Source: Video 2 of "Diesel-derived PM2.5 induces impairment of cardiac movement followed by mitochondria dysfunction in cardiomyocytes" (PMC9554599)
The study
The authors expose HL-1 cells, a mouse cardiomyocyte line that keeps differentiated cardiac electrophysiological properties, to diesel-derived fine particulate matter (PM2.5, NIST SRM 1650b) and test its effects on the cells using viability, ATP, ROS, gene expression, amino acid, mitochondrial and calcium measurements.

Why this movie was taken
It is one of three calcium movies, apparently one per dose (0, 10 and 100 µg/mL). The label in the frames says this is the 10 µg/mL dose, the low dose. Cells were treated for 12 h, then loaded for 1 h at 37°C with Fluo-4 AM, a calcium indicator that is brighter when calcium rises, rinsed with Tyrode's solution and filmed live on a widefield fluorescence microscope. Single panel, shown in greyscale. The label says 30 fps; there is no clock, and whether this is the recording or playback rate is not stated. About 241 of the 999 frames are distinct. Scale bar 50 µm. The paper does not identify the small bright spots.

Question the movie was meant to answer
At this dose, do the cells show calcium fluctuations, how often, and over how much of the field?

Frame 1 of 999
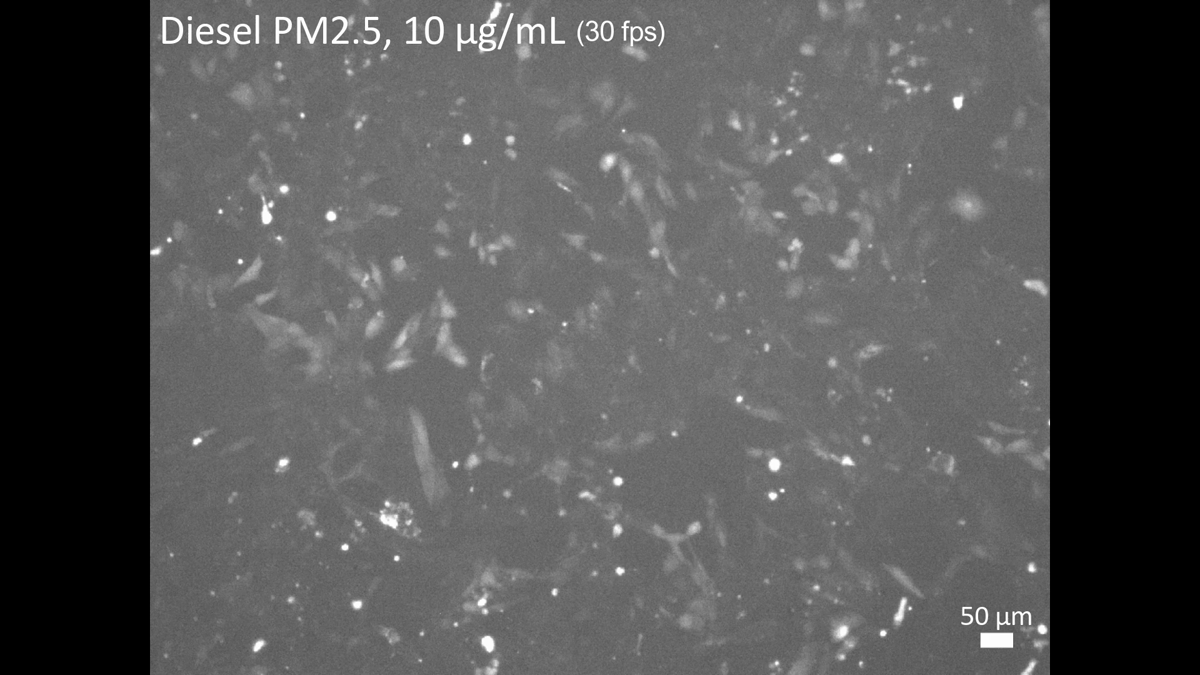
HL-1 cells are a mouse atrial muscle line that, when confluent, normally fires spontaneously and contracts. In such cells, membrane depolarisation opens voltage-gated calcium channels, and the calcium that enters triggers ryanodine receptors to release much more from the sarcoplasmic reticulum. SERCA and the sodium-calcium exchanger then clear it, while gap junctions carry the excitation from cell to cell, so a healthy sheet tends to flash together. Fluo-4 reports the cytosolic part of this cycle. The test is whether 12 h with low-dose diesel particles leaves the cycle and its spread intact; particles could plausibly disturb it through oxidative stress, ATP shortage or damaged channels and pumps.

At this instant most of the layer is dim, consistent with low, diastolic-like calcium, though one frame cannot separate rest from a phase of a transient. Scattered spindle-shaped and branched cells, some in small clusters, stand out modestly above their neighbours. They may hold more calcium, but they may equally be thicker or have loaded more dye, since Fluo-4 is not ratiometric. The compact, very bright spots are unidentified: perhaps rounded, dying cells with calcium overload, or debris or trapped dye. Only changes over time will show which cells are cycling calcium.

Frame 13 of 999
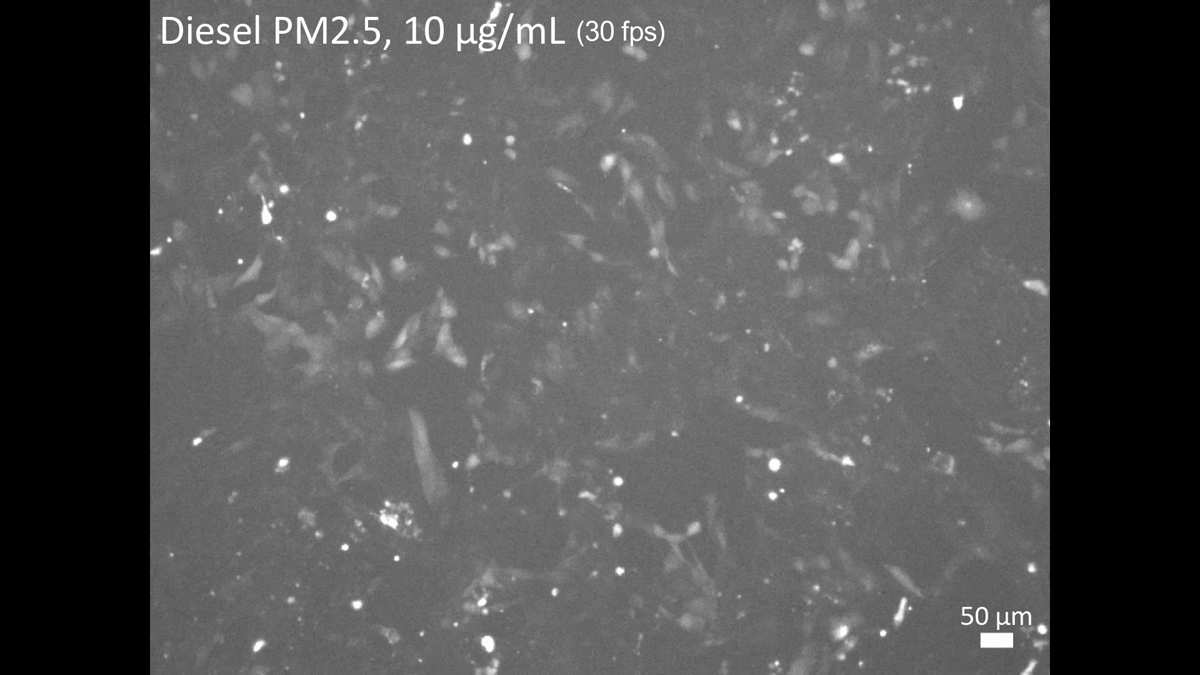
The HL-1 layer shows no resolvable calcium transient over this interval. The spindle-shaped and branched cells keep nearly the same Fluo-4 brightness, as do the dim cells around them, and no wave of signal passes from cell to cell. Small differences in faint cells are no larger than the flicker between neighbouring frames. A release of sarcoplasmic calcium would normally raise the signal sharply, then let it decay as SERCA and the sodium-calcium exchanger clear the cytosol.

The interval is only about 0.4 s of playback, with few distinct images, so the simplest reading is a quiet gap between beats. It cannot show that low-dose particles have silenced the cells. The steady brightness of the clusters fits uneven dye loading or cell thickness, though sustained calcium elevation remains possible. Most compact bright spots are constant too, but many are clipped at the top of the display range, so small changes in them would be hidden. A less bright body at the upper end of the curved cell near the top is the exception: it brightens slightly and smoothly, unlike a beat.

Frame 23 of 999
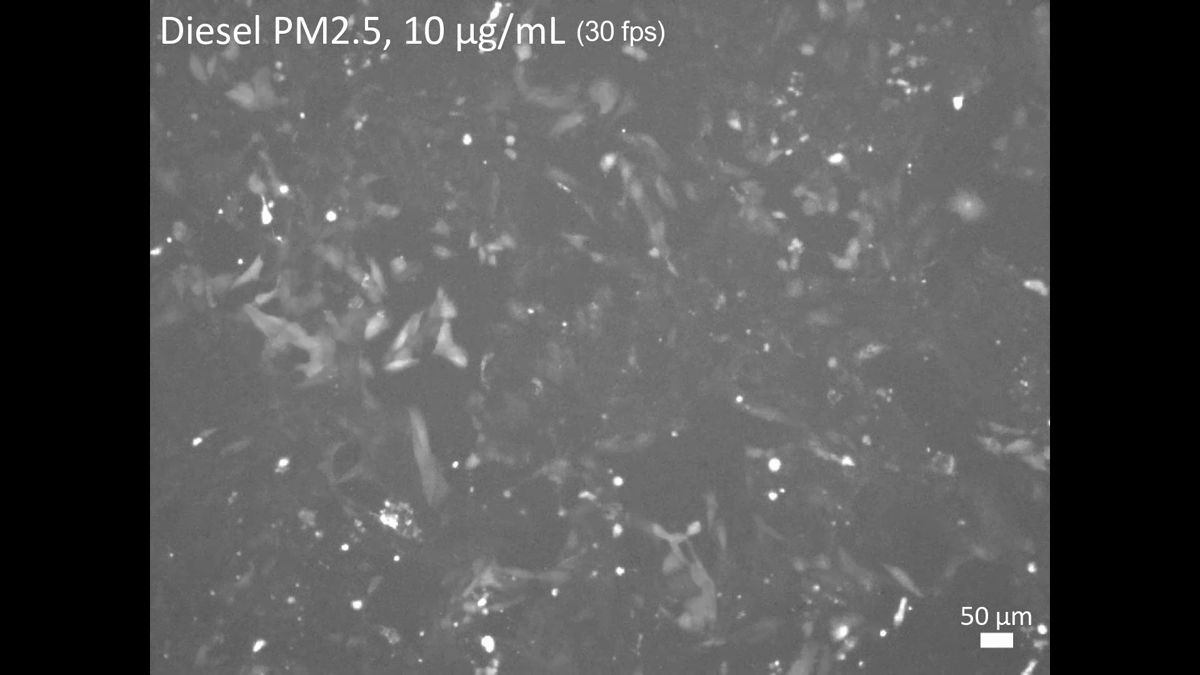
HL-1 cells on the left of the layer fire a calcium transient, so low-dose particles have not abolished calcium release, and the earlier stillness was at least partly a gap between beats. The branched sheet and neighbouring spindle cells brighten together between frames 15 and 20, and dim cells among them become visible. Such a fast, shared rise fits calcium-triggered sarcoplasmic release, with gap junctions probably linking the cells. By frame 23 the branched sheet is fading slightly, as expected once SERCA and the sodium-calcium exchanger begin clearing calcium.

Cells several hundred micrometres away, toward the top of the layer, reach clear brightness only at frame 23, while a branched group near the bottom is already raised at frame 20. This staggering could be slow, patchy conduction or separate pacemaking clusters. Most cells on the right, and the long isolated spindle cell, barely change, so activity is regional here. Without the untreated control, that patchiness cannot be attributed to particles. The compact bright spots do not join in.

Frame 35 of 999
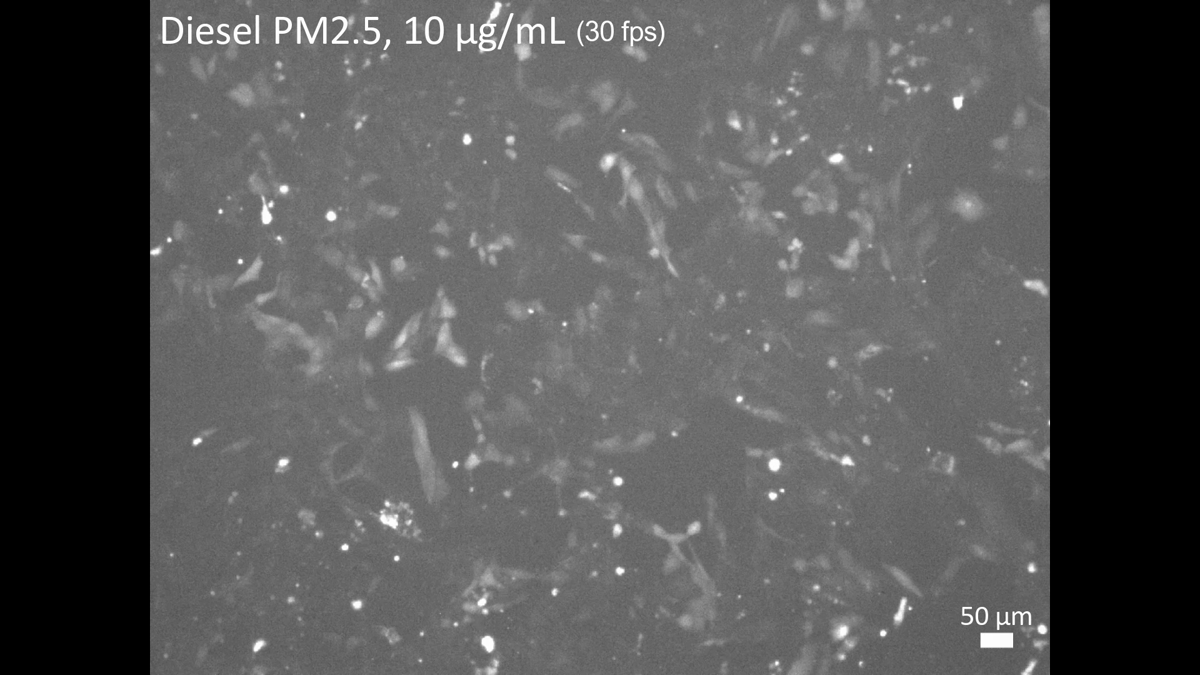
The calcium transient is now seen across much of the layer: cells on the left are clearing calcium while cells in the centre and on the right are raised. The branched sheet and its neighbours, and the curved cell near the top, fade gradually through frame 35, a slower phase than their rise, as expected when SERCA and the sodium-calcium exchanger pump calcium out of the cytosol. The elongated cluster in the upper middle rises at about frame 27, some 8 frames after the sheet, as do dim cells farther right; those at the upper right edge follow near frame 31. Much of the right side was therefore late rather than silent.

The order is not a clean sweep, because the branched group near the bottom and some cells at the lower right edge rose by about frame 23, before the centre. One beat cannot tell conduction through gap junctions from separate pacemaking groups that happened to fire close together. The long isolated spindle cell shows no clear transient. Two compact bodies, one at the upper end of the curved cell and one right of the upper-middle cluster, brighten smoothly across the interval instead of stepping with the beat, so their calcium may be rising by a slower, separate process.

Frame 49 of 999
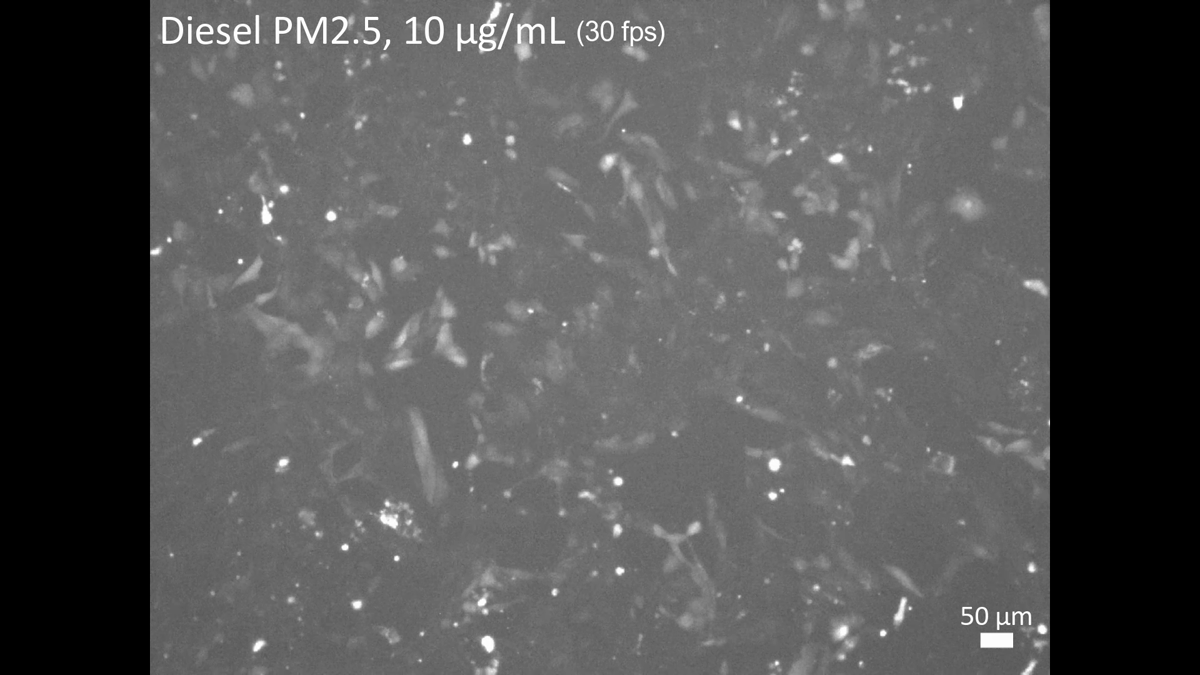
Most of the HL-1 layer is now in the recovery phase, with calcium falling on both sides of the field. The curved cell near the top has almost faded out, the elongated upper-middle cluster is dimming, and the late-rising cells farther right and at the upper right edge are sinking back toward background. No second wave follows. This decline takes longer than the rise did, consistent with SERCA and the sodium-calcium exchanger clearing calcium, so removal still works at this dose, though its speed cannot be judged without the control.

A few cells run against the trend. A triangular cell just above the elongated cluster brightens abruptly at about frame 43 while its neighbours fade, and a dim oval cell right of the bright left-hand group rises in two steps at frames 39 and 43. They may be weakly coupled and excited late, or may be releasing calcium independently. The left-hand group and the long spindle cell stay bright, so much of their signal is probably baseline dye or thickness.

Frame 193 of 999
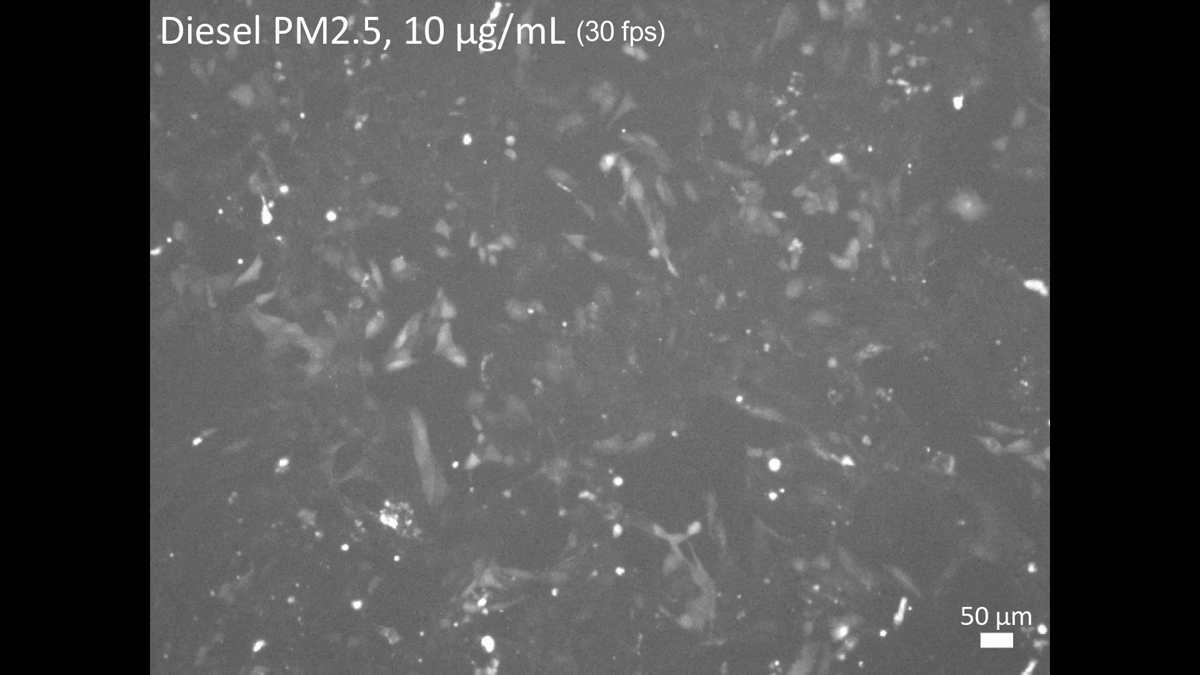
The HL-1 layer keeps beating, so calcium release and clearance remain repeatable. The branched sheet on the left fires near frames 65, 113 and 165, each time rising sharply and fading more slowly, and the curved cell near the top follows about 4 frames later. The elongated upper-middle cluster fires near 83, 133 and 185. Counting from the first beat, its lag behind the sheet grows from 8 to about 20 frames and its cycle is longer, near 52 frames against 48. A fixed conduction path would keep a constant lag, so the cluster probably follows a different pacemaker, or a route whose delay is lengthening. The Y-shaped group low in the layer, which fires with the cluster at 185, also keeps a longer cycle than the sheet.

An oval cell above and right of the left-hand group rises near frame 133 and stays high until about 167, much longer than its neighbours' transients, so it keeps its own timing.

A slower process runs alongside the beat. The bodies at the upper end of the curved cell and right of the upper-middle cluster peak and then fade to a steady lower level by about frames 165 and 190, while a cell at the right edge brightens steadily from about 130. These look like slow calcium rises in non-beating cells; dye or focus effects seem less likely because neighbours stay steady. In the beating cells, baseline has not climbed.

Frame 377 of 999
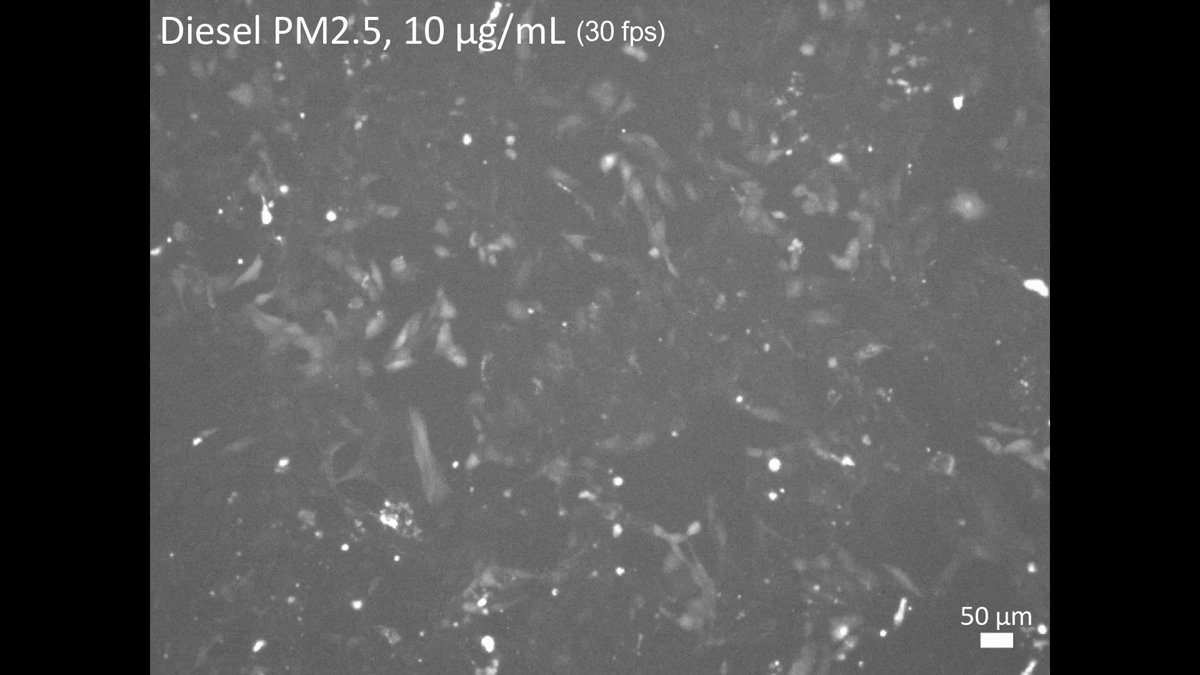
The left-hand HL-1 cells still complete the same calcium cycle, firing near frames 211, 257, 301 and 347, so neither release nor clearance has visibly run down. The curved cell near the top follows the last beat at about 353 and has nearly faded by 371. If playback is real time, it trails the sheet by roughly 0.1–0.2 s over about half a millimetre, some 3–5 mm/s. Other work gives about 20 mm/s for the parental HL-1 line and 4–41 mm/s among its clones (PMC3938655), so this is at the slow end; sparse, winding gap-junction routes could explain it.

The upper-middle cluster does not keep to the sheet. It fires near 237, 293 and 343–347, so its lag grows to 26 and then 36 frames until the two flash together at about 347. That drift through a whole cycle is what two pacemakers of unequal rate would produce, and it is hard to explain by one wave spreading from the left.

The oval cell above and right of the left-hand group rises near 331–335, holds a plateau to about 367 and then fades, a long transient on its own schedule. The cell at the right edge keeps its place and outline but stays strongly bright from about 280, with no beat visible, as expected for sustained calcium elevation. Resting Fluo-4 signal in beating cells has not climbed.

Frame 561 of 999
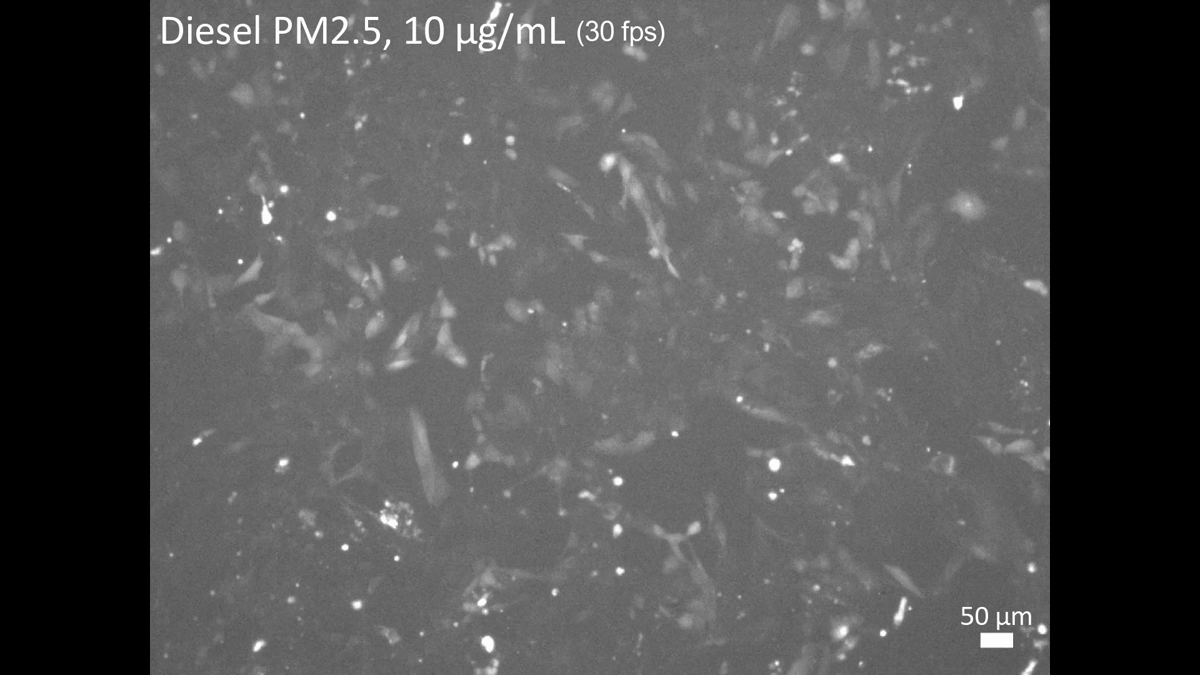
The layer is still cycling calcium, so pacemaking, sarcoplasmic release and clearance all persist at this dose. The left-hand branched sheet fires near frames 393, 441, 489 and 531, each time rising steeply and declining more slowly, and the curved cell near the top follows within about 4 frames. The elongated upper-middle cluster fires near 399, 455, 509 and 561. Its cycle is therefore about 54 frames against 46 in the sheet, or some 33 and 39 beats per minute if playback is real time, and its lag widens from 6 to 30 frames across these four beats. Two regions with their own pacemakers, weakly coupled at best, explain this more simply than one fixed route. Comparable transient heights and resting Fluo-4 signal argue against store depletion or progressive overload in the beating cells.

The bright cell at the right edge, high at the start of this interval, fades steeply between about frames 450 and 520 and ends slightly below its brightness at the start of the movie. It keeps its place and outline throughout, so loose material is unlikely, and the whole rise and fall fits a slow calcium elevation that has now been cleared.

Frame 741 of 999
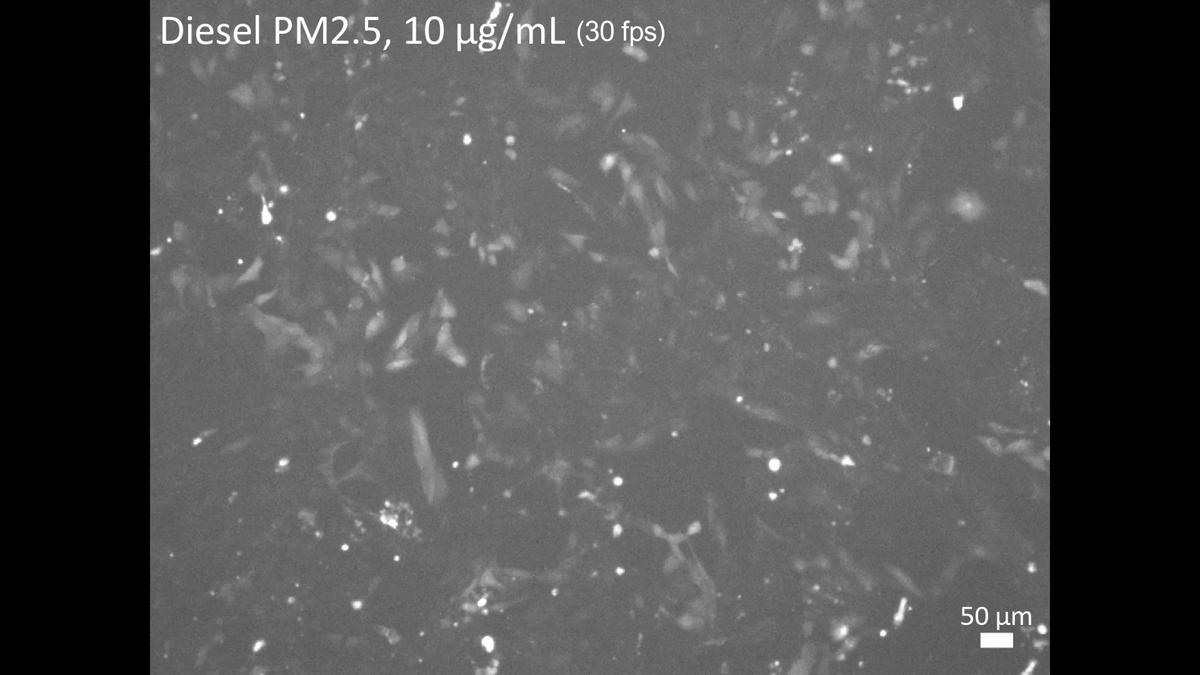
The left-hand HL-1 cells keep a steady rhythm. The branched sheet is low at 695–701, rises to a peak at 712–718 and declines more slowly through 741. That peak follows the one at 532 by about 183 frames, which fits four cycles of about 46. The curved cell near the top again follows, around 718–724, so that local pathway looks preserved.

The elongated upper-middle cluster was bright about 30 frames after the left-hand peak at 561. Now it fires just before the sheet at 613 and together with it at about 663 and 711–715, so it and several central and right-hand cells are dim by 741. The phase slip that separated the two regions has slowed for these beats. That could be weak coupling pulling two pacemakers into step, or a chance change in rate. The oval cell above and right of the left-hand group starts another long transient at about 731. Resting Fluo-4 in beating cells has not climbed, so calcium handling looks intact while coordination between regions is loose.

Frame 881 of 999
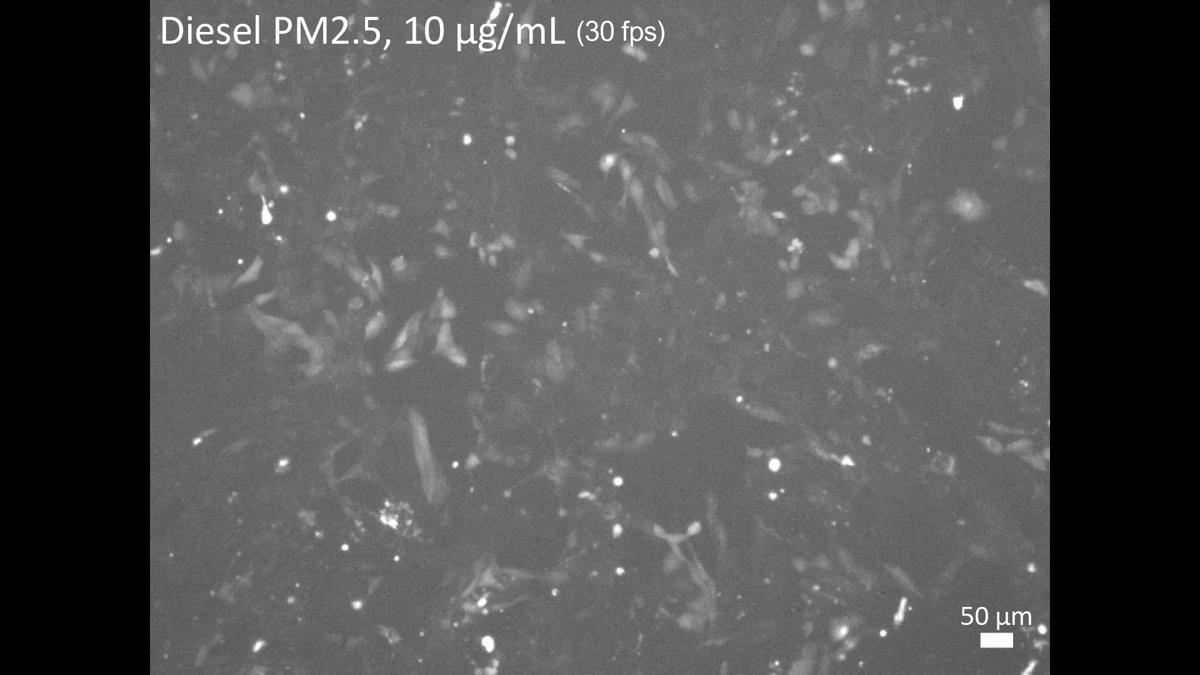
The left-hand HL-1 cells hold their rhythm late into the movie, so neither calcium release nor clearance is visibly running down. The branched sheet fires near frames 759, 805 and 857, then fades through 881. The peak near 857 falls about 140 frames after the one at 712–718, which fits three more cycles of roughly 46–47. The curved cell near the top reaches its peak at about 861, so the sheet-to-top sequence is still preserved.

The elongated upper-middle cluster fires near 763, 809 and 861, about 4 frames after the sheet each time. The two regions therefore stay almost in step for these three beats, where earlier their lag widened with every beat. Weak gap-junction coupling may be entraining one region to the other for a while, although a matching drift in rate would look the same. The oval cell above and right of the left-hand group rises at about 869, roughly three left-hand cycles after its previous rise near 731. It could be a poorly coupled cell that responds to only some beats, or a slow pacemaker of its own. Resting Fluo-4 signal in beating cells has not climbed, giving no sign of overload.

